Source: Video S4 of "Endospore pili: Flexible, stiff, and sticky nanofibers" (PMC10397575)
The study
Bacillus cereus group spores carry protein fibres called endospore appendages (Enas): S-Enas, micrometres long, and L-Enas, hundreds of nanometres long. The authors compare wild-type spores with mutants lacking one or both Ena types, or the outer exosporium layer, using video and optical tweezers.

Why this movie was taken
It is one of a set, one strain or more per condition, of spores settled on a glass coverslip in water. This one should be wild-type Bacillus paranthracis NVH 0075/95 (S+ L+). Single-panel, unstained bright-field view; no fluorescent marker. Brownian motion was recorded, and a 1064 nm laser trap was used to try to trap and move spores. The Enas are too thin to be resolved here. Frame interval, duration and scale are not stated.

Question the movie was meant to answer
How do spores of this strain behave on the glass and towards one another, on their own and when the trap is applied?

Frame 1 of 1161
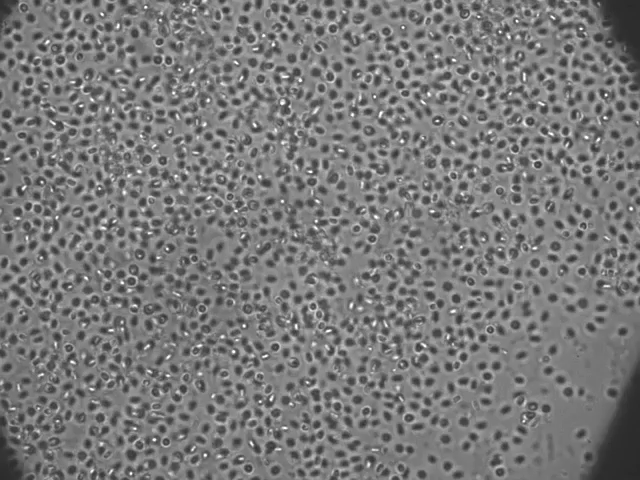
These are dormant *Bacillus* spores, each with a dehydrated, mineral-rich core inside cortex and coat layers, all enclosed by the loose exosporium. In the *B. cereus* group, Enas project from this body: micrometre-long S-Enas and shorter L-Enas, here probably both, if this is the wild type. Spores have no motors, so without flow or the laser only gravity, thermal jostling and surface forces move them. The fibres could hold neighbours apart, tangle them together or tether them to glass. The experiment probes which by recording Brownian motion and then pulling with the trap: a free spore should be drawn in alone, whereas a tethered one should resist or drag its neighbours.

At the start the spores form a crowded layer that thins toward one margin. Many sit a fraction of a body width to a body width apart instead of packing wall to wall, although some touch or overlap in small, blurred heaps. Fibres too thin to see could maintain these gaps, but chance settling or surface charge could too. Round and oval profiles suggest spores standing on end and lying flat. Dark bodies and bright slivers probably reflect different heights and tilts relative to focus, so darkness alone is not evidence of germination. One frame cannot show mobility, and no trapping is evident yet.

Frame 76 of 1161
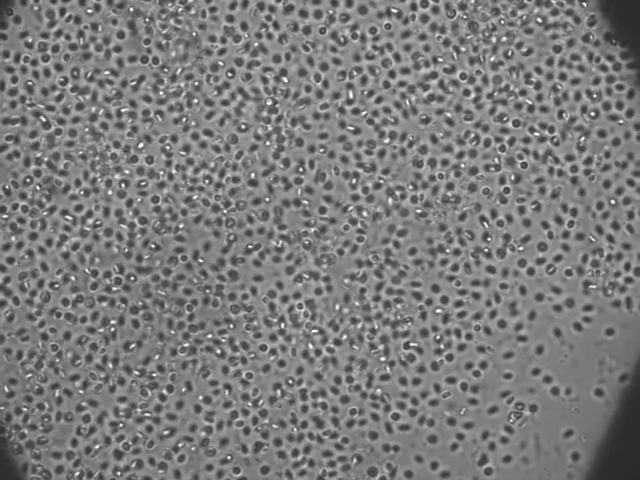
The spores mostly hold their places while jostling locally, as expected of confined particles rather than freely diffusing ones. While the stage rests, a typical spore strays only about 4% of a body length from its mean position, and its excursions grow little between 8 and 40 frames. Widely spaced spores stray about as little as crowded ones, so crowding is unlikely to be the main constraint; adhesion to the glass, by Enas or the exosporium, fits better. Bright slivers and rings change shape in place, suggesting slight rocking that shifts how a refractile spore bends light, rather than any change in its core.

From about frame 63 the whole population moves sideways together, including isolated marginal spores. That is a stage movement, not spore migration. One place behaves differently: in a small heap near the middle of the field, spores blur and tilt as the layer starts to move, and a ringed, grainy knot stays behind while the layer travels about a body length. Spores just beside it lag slightly too. This is the first sign of the fixed laser focus holding spores, though so short a move could not by itself exclude tumbling within the heap.

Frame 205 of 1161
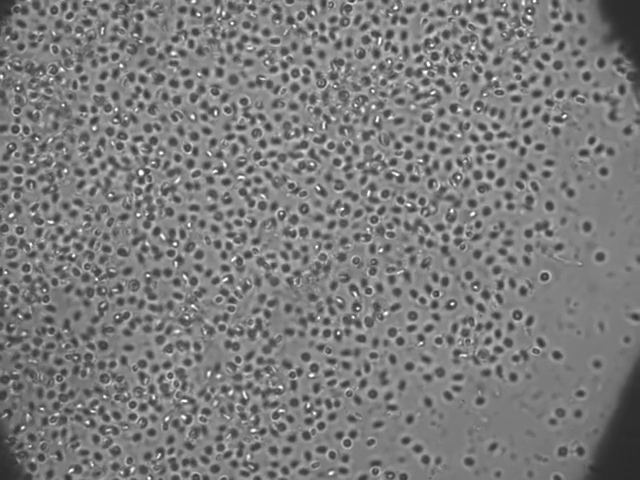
The laser focus now clearly captures spores, because one stays in place while the rest of the layer is carried past. The ringed knot near the middle of the field first remains there for about a body length of stage travel, then breaks up into blurred, bunched spores. Around frame 145 a single spore is drawn out at the same place, becomes ringed, and stays there until about frame 177, while its former neighbours move off by about four body lengths, first sideways and then diagonally. A bare space opens between it and the cluster it left. The spore was therefore not firmly glued to the glass or rigidly bound to those neighbours; any Ena links must have been weak, slack or able to slide. It becomes lost in a passing tangle of tilted spores, and another ringed spore lies at the focus by the end.

Elsewhere the spores keep their relative arrangement, and the emptier area is a new part of the glass, not spores dispersing. At the margin an isolated spore beside a thin curved fragment keeps about the same offset from it in the second half, with no neighbours to hem it in, so loose attachment to the glass is plausible there.

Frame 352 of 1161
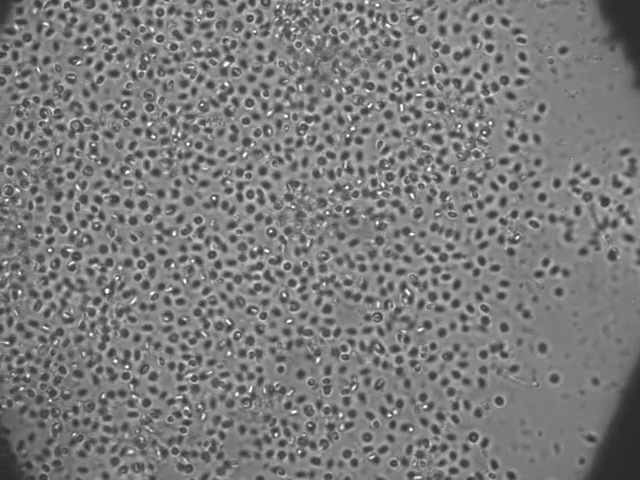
The trap keeps holding spores one after another as the stage carries the layer diagonally, then partly back sideways. A ringed spore sits at the focus near the middle of the field for the first 20 to 30 frames while the layer moves several body lengths past it. It gives way to a jumble of dark and bright profiles, and later another ringed spore stays at the same spot through the change of direction. Its profile keeps changing, so it probably turns or bobs in the beam. Spores arriving at the focus bunch around it, then most ride on with the layer, so replacement of one captive by another is more likely than steady gathering. Spores farther than about one and a half body lengths are not visibly slowed, so no Ena-linked chain is dragged.

At the margin most spores hold their positions, and a loose group of five keeps its spacing. The isolated ringed spore is looser: it shifts by about half a body width relative to the layer, then partly returns. Confined wandering of this kind would suit a flexible tether, perhaps an Ena, but near-wall diffusion is possible.

Across a nearly bare gap, spores gathered around elongated material, possibly sporulation debris, also keep visible gaps.

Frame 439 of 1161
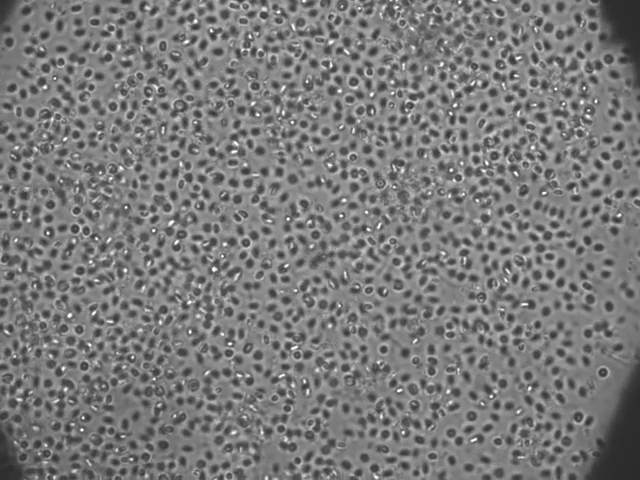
The trap catches spores and loses them again as the stage brings the denser interior back. A large ringed spore sits at the laser focus at the start of the interval. Around frames 379 to 385 another stays there while the layer moves most of a body length, with dark spores closing up behind it in a short row; it then slips out and rides away with the layer. Drag, contact with arriving spores or adhesion probably beat the optical force. The row could mean brief spore-to-spore sticking, perhaps through Enas, but simple piling-up against an obstacle would look the same. For some tens of frames ordinary dark spores then cross the focus, before a dark, grainy patch forms there at the end, probably newly disturbed spores.

The rest remains one coherent layer: parallel oval spores, small heaps and most gaps keep their arrangement, and bright profiles flicker with tilt. The isolated marginal spore drifts late in the interval by more than half a body width relative to the layer, while a dark oval neighbour stays put. It must therefore be moving itself, either diffusing slowly near the glass or swinging on a flexible tether such as an Ena.

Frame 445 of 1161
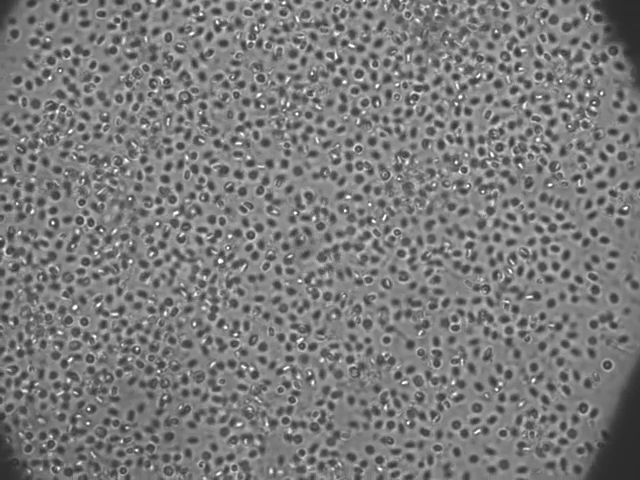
One spore appears to be captured over these few frames. The dark, grainy patch near the middle of the field resolves into a dark, ringed profile that stays at the same spot while the stage carries the layer about a body length diagonally. The focus probably drew a spore in and turned or lifted it, changing how it bends light; one passing heap would have moved on with the layer. So short an interval shows a catch but not how firmly it is held.

Just beside it a row of spores rides with the layer, with no visible inward pull, and the isolated marginal spore, the spores stacked in pairs and the short parallel row also move together with gaps nearly unchanged. The optical force therefore acts on the spore at the focus without reaching its neighbours through Enas that can be detected here. Thermal rocking continues, as bright slivers and rings alter in place.

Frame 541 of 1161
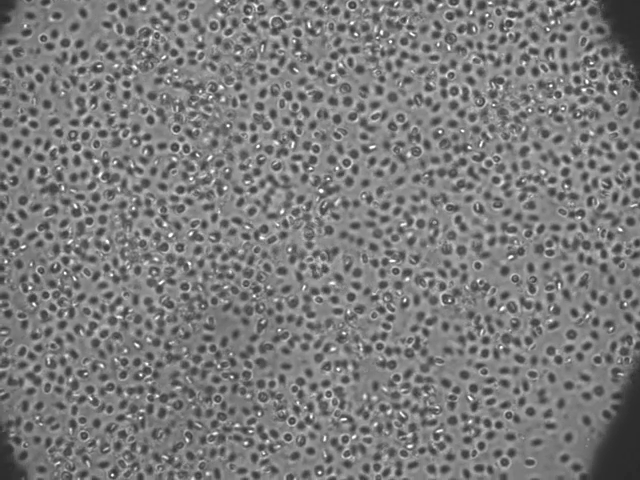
The trap now holds single spores for long enough to be certain of capture. As the stage carries the layer steadily along a diagonal, a ringed spore first sits at the focus near the middle of the field, then gives way to a short series of paired and grainy profiles. From about frame 495 to 531 one ringed spore stays there while the layer moves four to five body lengths past it. Successive spores crossing the spot would not give such a continuous profile, and a heap riding with the layer would have left.

The captive alternately looks small and bright or broad and ringed, so it is probably bobbing along the beam or turning. It passes between settled neighbours without pulling a train of them: beyond about one and a half body lengths the layer's movement is not measurably slowed. That argues against a continuous, taut Ena network here, although brief or slack links would escape notice. By the end, arriving spores collide with it and make a small knot of tilted, ringed profiles. Elsewhere spores keep their neighbours and gaps.

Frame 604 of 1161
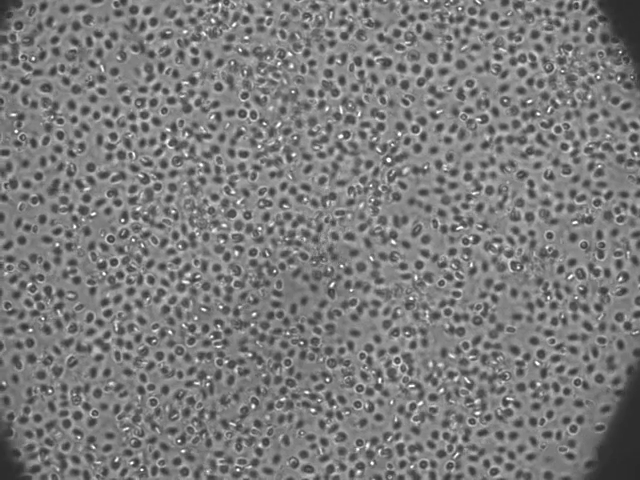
The trapped spore survives collisions with its neighbours, and the tangles it makes are shed rather than kept. As the stage carries the layer on a steady diagonal, several tilted spores bunch against the profile at the laser focus. Around frames 559 to 575 they draw out into a short grainy tail on the downstream side and ride away with the layer, while a ringed profile stays at the focus. Ringed, dark and bright profiles follow at the same spot, so the captive is probably turning, or is being exchanged for newcomers.

The tail shows that disturbed spores stay close together briefly. Enas could bind them for a moment, but drag behind a captive and simple contact would do the same. The pull does not spread: an adjacent ringed pair and small heaps a few body lengths away keep their arrangement and move with the layer. Any Ena links there transmit no visible force.

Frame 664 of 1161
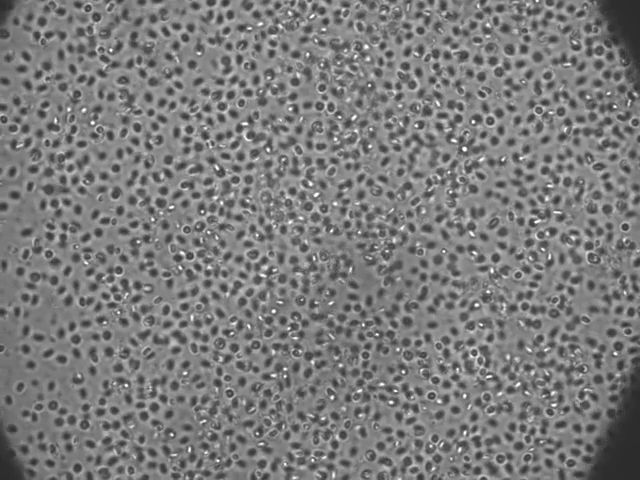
The trap keeps a spore at its focus while a heap of disturbed spores rides away from it. As the stage carries everything mainly sideways, a crowd of tilted, ringed spores and the bare patch beside it move on with the settled layer, so most of that crowd is not held. Within and behind it a ringed profile remains near the middle of the field, clearest from about frame 645, while a conspicuous ringed spore passes just beside it with the layer. The profile is then one held spore, or one quickly replaced by the next in the crowd.

The contrast is informative. The spore at the focus can be kept against several body lengths of stage travel, but those tipped aside settle back into the motion of the layer almost at once. Surface contact, perhaps through Enas, and drag seem strong enough to reclaim spores that are out of the beam. No neighbours are dragged in a chain. Elsewhere, spores rock in place and gaps persist, even toward the sparse margin entering view.

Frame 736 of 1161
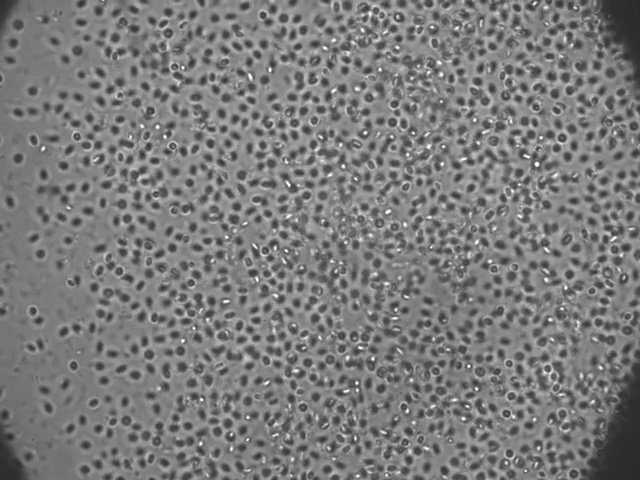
The laser focus now gathers several spores at once, though only briefly. A ringed, often grainy profile stays near the middle of the field through most of the interval while the stage moves the layer several body lengths, first sideways and then diagonally. Around frames 713 to 725 it swells into a dark, grainy knot about two body lengths across, probably several spores held or jammed together and tilted out of focus. It then loosens, and a trail of blurred spores leads downstream. Such crowding into the beam could be helped by Ena-to-Ena sticking, but a trap swept through dense spores would also fill without it.

The earlier heap of tilted spores, the bare patch beside it and a neighbouring ringed pair all travel together, almost unchanged in spacing, so disturbed spores rejoin the settled layer once out of the beam. The disturbance stays within a few body lengths. Farther away, spores rock in place and keep their gaps, including those entering at the sparse margin.

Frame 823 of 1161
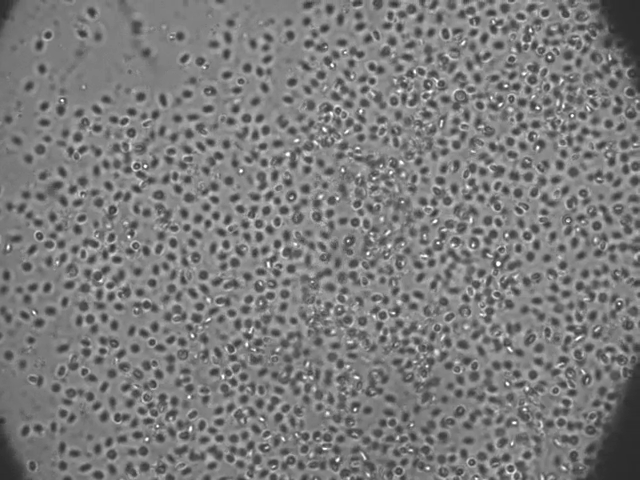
The trap ploughs through the layer, holding a small changing load and leaving displaced spores in its wake. As the stage moves the chamber steadily along one line, a grainy, ringed profile stays near the middle of the field early in the interval. Tilted spores then pile up around it, and most stream away downstream as a blurred heap. In the last 10 or so frames a small ringed spore sits at the same spot while ordinary dark spores pass, so something is held even after the heap has gone.

Spores in the path are easily dislodged, which tells against rigid attachment to the glass for most of them. The rest of the layer barely notices: a conspicuous bright spore, the ringed pair and the older tilted heap move together, and spores beyond about one and a half body lengths from the focus keep pace with the layer. A taut Ena network would have spread the pull further. Spores entering at a new sparse margin sit well apart and keep their arrangement while rocking and flickering, as expected of loose individual attachment.

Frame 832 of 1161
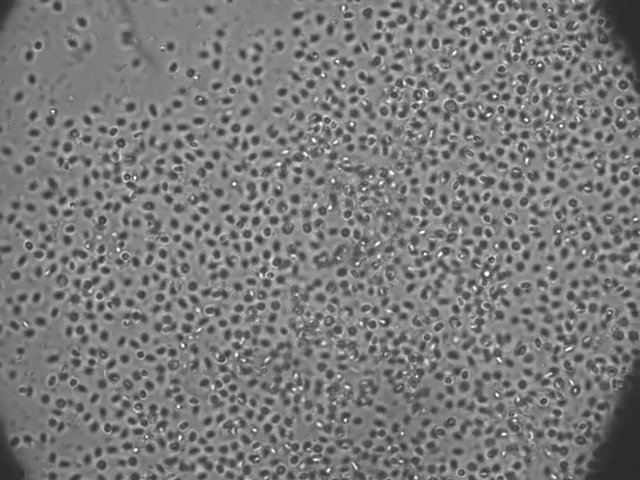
One spore remains in the trap through this short move. A ringed profile near the middle of the field keeps within about half a body length of one place while the stage carries the layer about one and a half body lengths diagonally. Its bright centre fades to a dim ring and spores beside it blur into a dark, grainy patch, which probably means that the captive changes tilt or height in the beam and that arriving spores are pushed aside. Drag could account for the small offset from its former place.

The tilted heap, a large ringed spore and a conspicuous bright spore nearby ride along and keep their spacing. The optical force is therefore local, and no Ena-mediated pull on more distant neighbours is visible.

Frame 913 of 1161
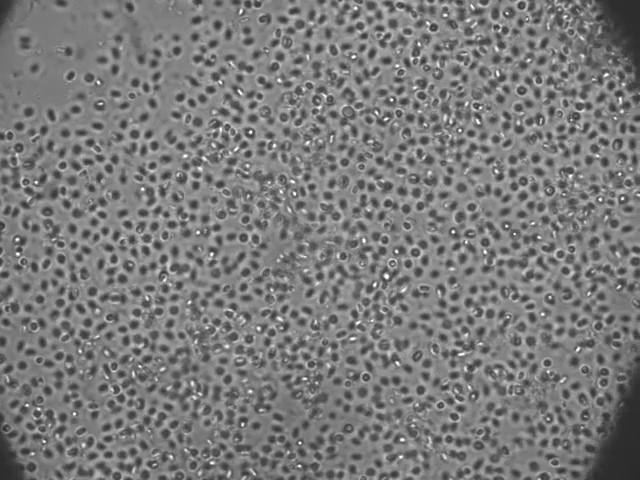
The trap holds a spore, loses it in a crowd and catches another as the stage carries the layer sideways. A small ringed spore stays near the middle of the field until about frame 849, while a dark cluster beside it moves off with the layer. From about frame 861 to 881 a larger ringed, grainy profile stays at the same spot while the layer moves about two and a half body lengths; its breadth suggests a spore raised out of focus or more than one spore. After that, bright and tilted spores crowd the focus and no single one can be followed.

Disturbed spores form a short trail down the direction of travel, then ride with the layer. They may be briefly stuck to one another by Enas, though jamming and drag would also make such a trail. The bright spore, a large ringed spore and a small bare area keep their spacing while travelling together, so no pull is passed on beyond the near neighbours.

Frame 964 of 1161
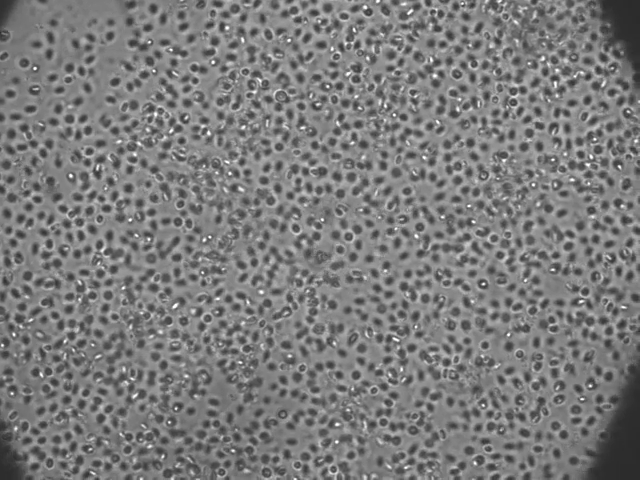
The trap again holds a spore against the moving layer. As the stage carries the layer sideways and then diagonally, a ringed spore becomes distinct near the middle of the field at about frame 925 and stays there for some 20 frames, while nearby spores move on by about two and a half body lengths. A broader, grainy profile follows at the same spot to the end. It may be the same spore raised or turned in the beam, joined by others, or a replacement, because arriving spores crowd against it.

The conspicuous bright spore rides toward the same spot and can no longer be recognised there, so it was probably tipped or lifted on arrival. Spores disturbed earlier ride away beside the large ringed spore and bare area, which keep their spacing. No neighbours are dragged in a chain, so Enas show no visible long-range coupling; short or slack links remain possible.

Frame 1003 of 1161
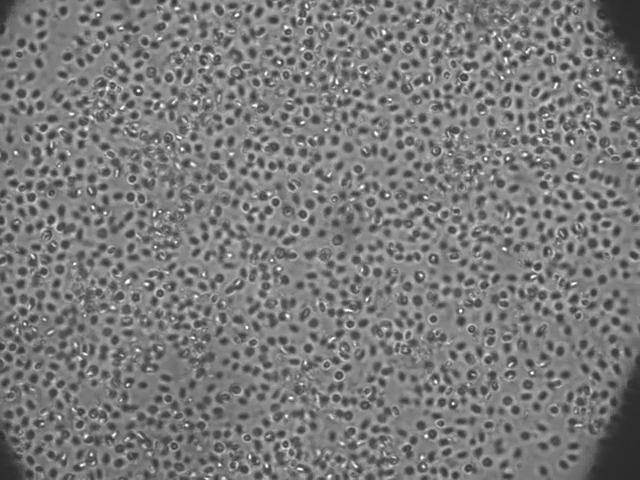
The laser focus keeps spores disturbed at one fixed place, and its load keeps changing. As the stage carries the layer several body lengths, first mostly sideways and then diagonally, a grainy profile near the middle of the field spreads into a bright, tilted tangle, shrinks, and shows as a distinct ringed spore around frame 993. By the end a broad ringed, grainy spore lies there, while the tilted spores once beside it have ridden off with the layer.

Spores are probably being caught, tipped or lifted and then exchanged as newcomers collide with them; one spore bobbing along the beam could explain part of the change, and crowding prevents a choice. The trap does not accumulate a growing cluster, so either spore-to-spore binding is weak here or drag strips spores off faster than they stick.

The adjacent heap and an end-to-end pair of spores keep their neighbours. Any Ena links there transmit no visible pull, though weak or slack ones could go unnoticed.

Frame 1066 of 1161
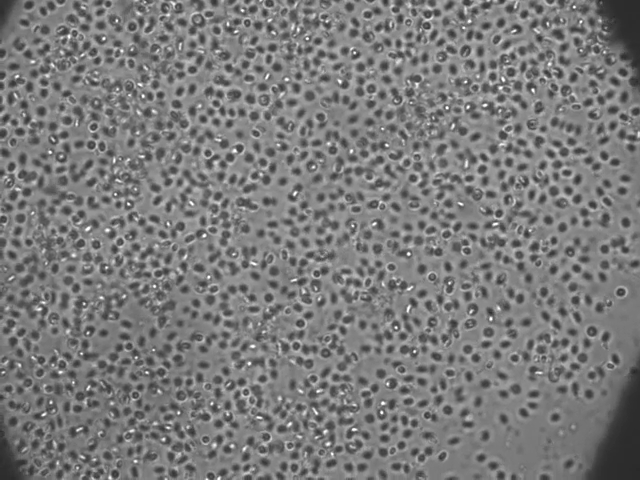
The trap is still working, and it shows most clearly where the layer is less crowded. A bright, ringed spore and then a small dark knot occupy the laser focus early in the interval. Around frames 1049 to 1061 a small ringed spore stays at that spot near the middle of the field while the stage carries the layer along a diagonal and then reverses. Other ringed spores nearby travel with the layer, so this is a captive and not a passing neighbour. Its ring changes size and brightness, probably as it turns or shifts along the beam.

Elsewhere, the heap beside the bare patch and an end-to-end row of oval spores keep their arrangement while bright profiles flicker with tilt. At the newly entering sparse margin, an isolated ringed spore keeps almost the same offset from a small clump during the second half. With no close neighbours confining it, adhesion to the glass is plausible, through Enas or the exosporium. Taken with the captive, this suggests an attachment that resists thermal kicks but gives way, or slides, under the optical force.

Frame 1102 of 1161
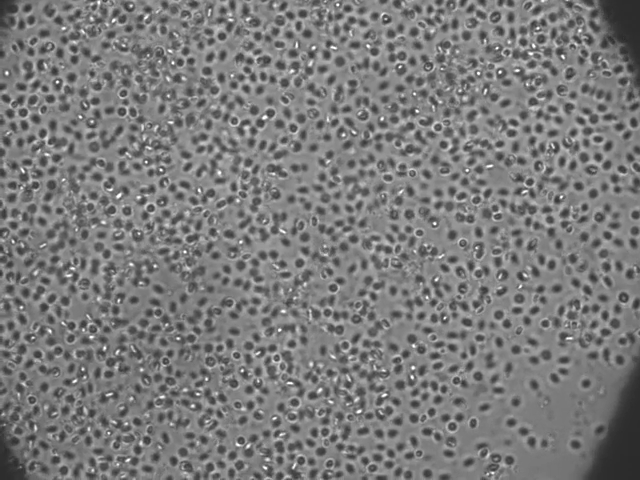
The trap carries its last spores through the layer and then lets go. A bright, ringed spore sits at the laser focus near the middle of the field around frames 1069 to 1073, followed at the same spot by a blurred, broad knot and then by a ringed spore. At about frame 1099, just before the stage stops, that spore leaves the focus by nearly a body length and joins the motion of the layer. The laser may have been switched off, or contact and drag may have beaten it. None of the surrounding spores is pulled along, so a long-range Ena link is again not evident.

Away from the trap the spores ride as one layer, but they are not all rigidly fixed. Beside a small bare area a bright sliver swings through roughly 35° in 35 frames while shifting about half a body width relative to the layer. It is probably a tilted spore turning under thermal kicks, which argues against several stiff attachments but not against one flexible tether, perhaps an Ena, or slow diffusion near the wall. A row of parallel oval spores keeps its order, and the isolated ringed spore at the margin holds its offset from an inner ringed neighbour, so mobility differs between spores.

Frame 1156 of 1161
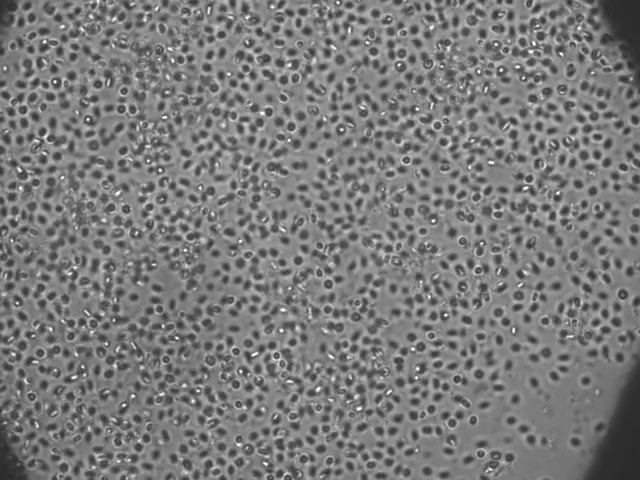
With the stage at rest, the spores give a clean view of their own Brownian motion: most are confined, but a minority move more freely. A typical spore strays only about 3% of a body length from its mean position, and its excursions barely grow between 8 and 40 frames. Well-separated spores stray as little as crowded ones, so crowding cannot be the main cause and adhesion is favoured, through Enas or the exosporium. The bright sliver that turned earlier stays nearly level.

A few spores shift by half a body width or more relative to their neighbours, and some ringed profiles brighten, broaden or tilt in place. Both fit free near-wall diffusion or a long, flexible tether rather than germination.

The spore that left the laser focus now stays about a body length from it and keeps its place in the layer, while its broad ring narrows to a dark spore with a small rim. It is probably settling back toward the glass or turning flat. It is not drawn in again, so the laser is probably off. A formerly trapped spore can thus become as still as its neighbours within some tens of frames, perhaps by re-attaching.

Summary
Dormant spores have no motors, so gravity, thermal kicks, surface forces and the laser account for their movement. From frame 1 they lie as a crowded layer with visible gaps, thinning at its margins. While the stage rests (before about frame 63 and after about frame 1104), a typical spore strays only 3 to 4% of a body length, isolated or crowded alike.

Between these times the stage carries the layer past a fixed laser focus near mid-field, and the trap works almost throughout. Single ringed spores stay at the focus while the layer passes by several body lengths, most clearly at frames 145–177, 205–229, 495–531, 861–881, 925–945 and 1049–1061. They change profile, collide with arriving spores and are lost or exchanged. The last leaves the focus at about frame 1100 and comes to rest in the layer.

The trap leaves a narrow track. Of tracked spores whose resting place came within a body length of the focus, only about one in eight could still be followed at that place, against at least nine in ten along sham paths. Three to four body lengths away most were unaffected. The last view overlaps the first, and away from the track the arrangement is largely preserved.

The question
On their own, most spores rock in place; their excursions level off, which favours attachment or confinement at the glass over slow free diffusion. A minority move more: an isolated marginal spore wandered up to about a body length and came back (frames 205–439), and a sliver turned (frame 1102).

Towards one another, they keep gaps and neighbours, with small heaps but no progressive clumping. Spores hit by the trap bunch or trail briefly, then separate.

With the trap, spores can be caught and kept in place against the moving glass, so most near the focus are not rigidly glued down. Spores beyond about one and a half body lengths are not measurably dragged, so no taut, long-range Ena network is seen; short, slack or sliding links remain possible. Whether spores can be lifted clear of the glass is not shown. In other work, a later paper on this strain reports that earlier tweezers experiments moved wild-type spores along a surface without lifting them off, while its own transfer assay found no significant effect of Enas on adhesion to glass (PMC12628813). The role of Enas cannot be judged from this movie alone, and nothing in the frames confirms the strain.

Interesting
1. Spores hold still against thermal kicks yet yield to the trap, and the spore lost near frame 1100 was soon as still as its neighbours. The attachment may be weak, sliding or quickly re-formed. I am confident of the behaviour, not the cause. Raising the trap power in steps on wild type and on each Ena mutant would give the force at which spores yield.

2. The disturbance around the trap is only a few body lengths wide, although micrometre-long fibres could reach neighbouring spores. Links may be few, slack or quickly broken. My confidence is moderate, because drag and collisions also shape the track. Dragging one spore slowly past an isolated neighbour, at known distances and in Ena mutants, would test this.

3. Spores keep gaps even in sparse patches, whereas another movie of this set shows spores clumped wall to wall, so gaps are not inevitable. Fibres or the exosporium might act as spacers. My confidence is low, since settling followed by sticking would also freeze random gaps. Comparing neighbour distances with simulated settling, across mutants and salt concentrations, would separate these.

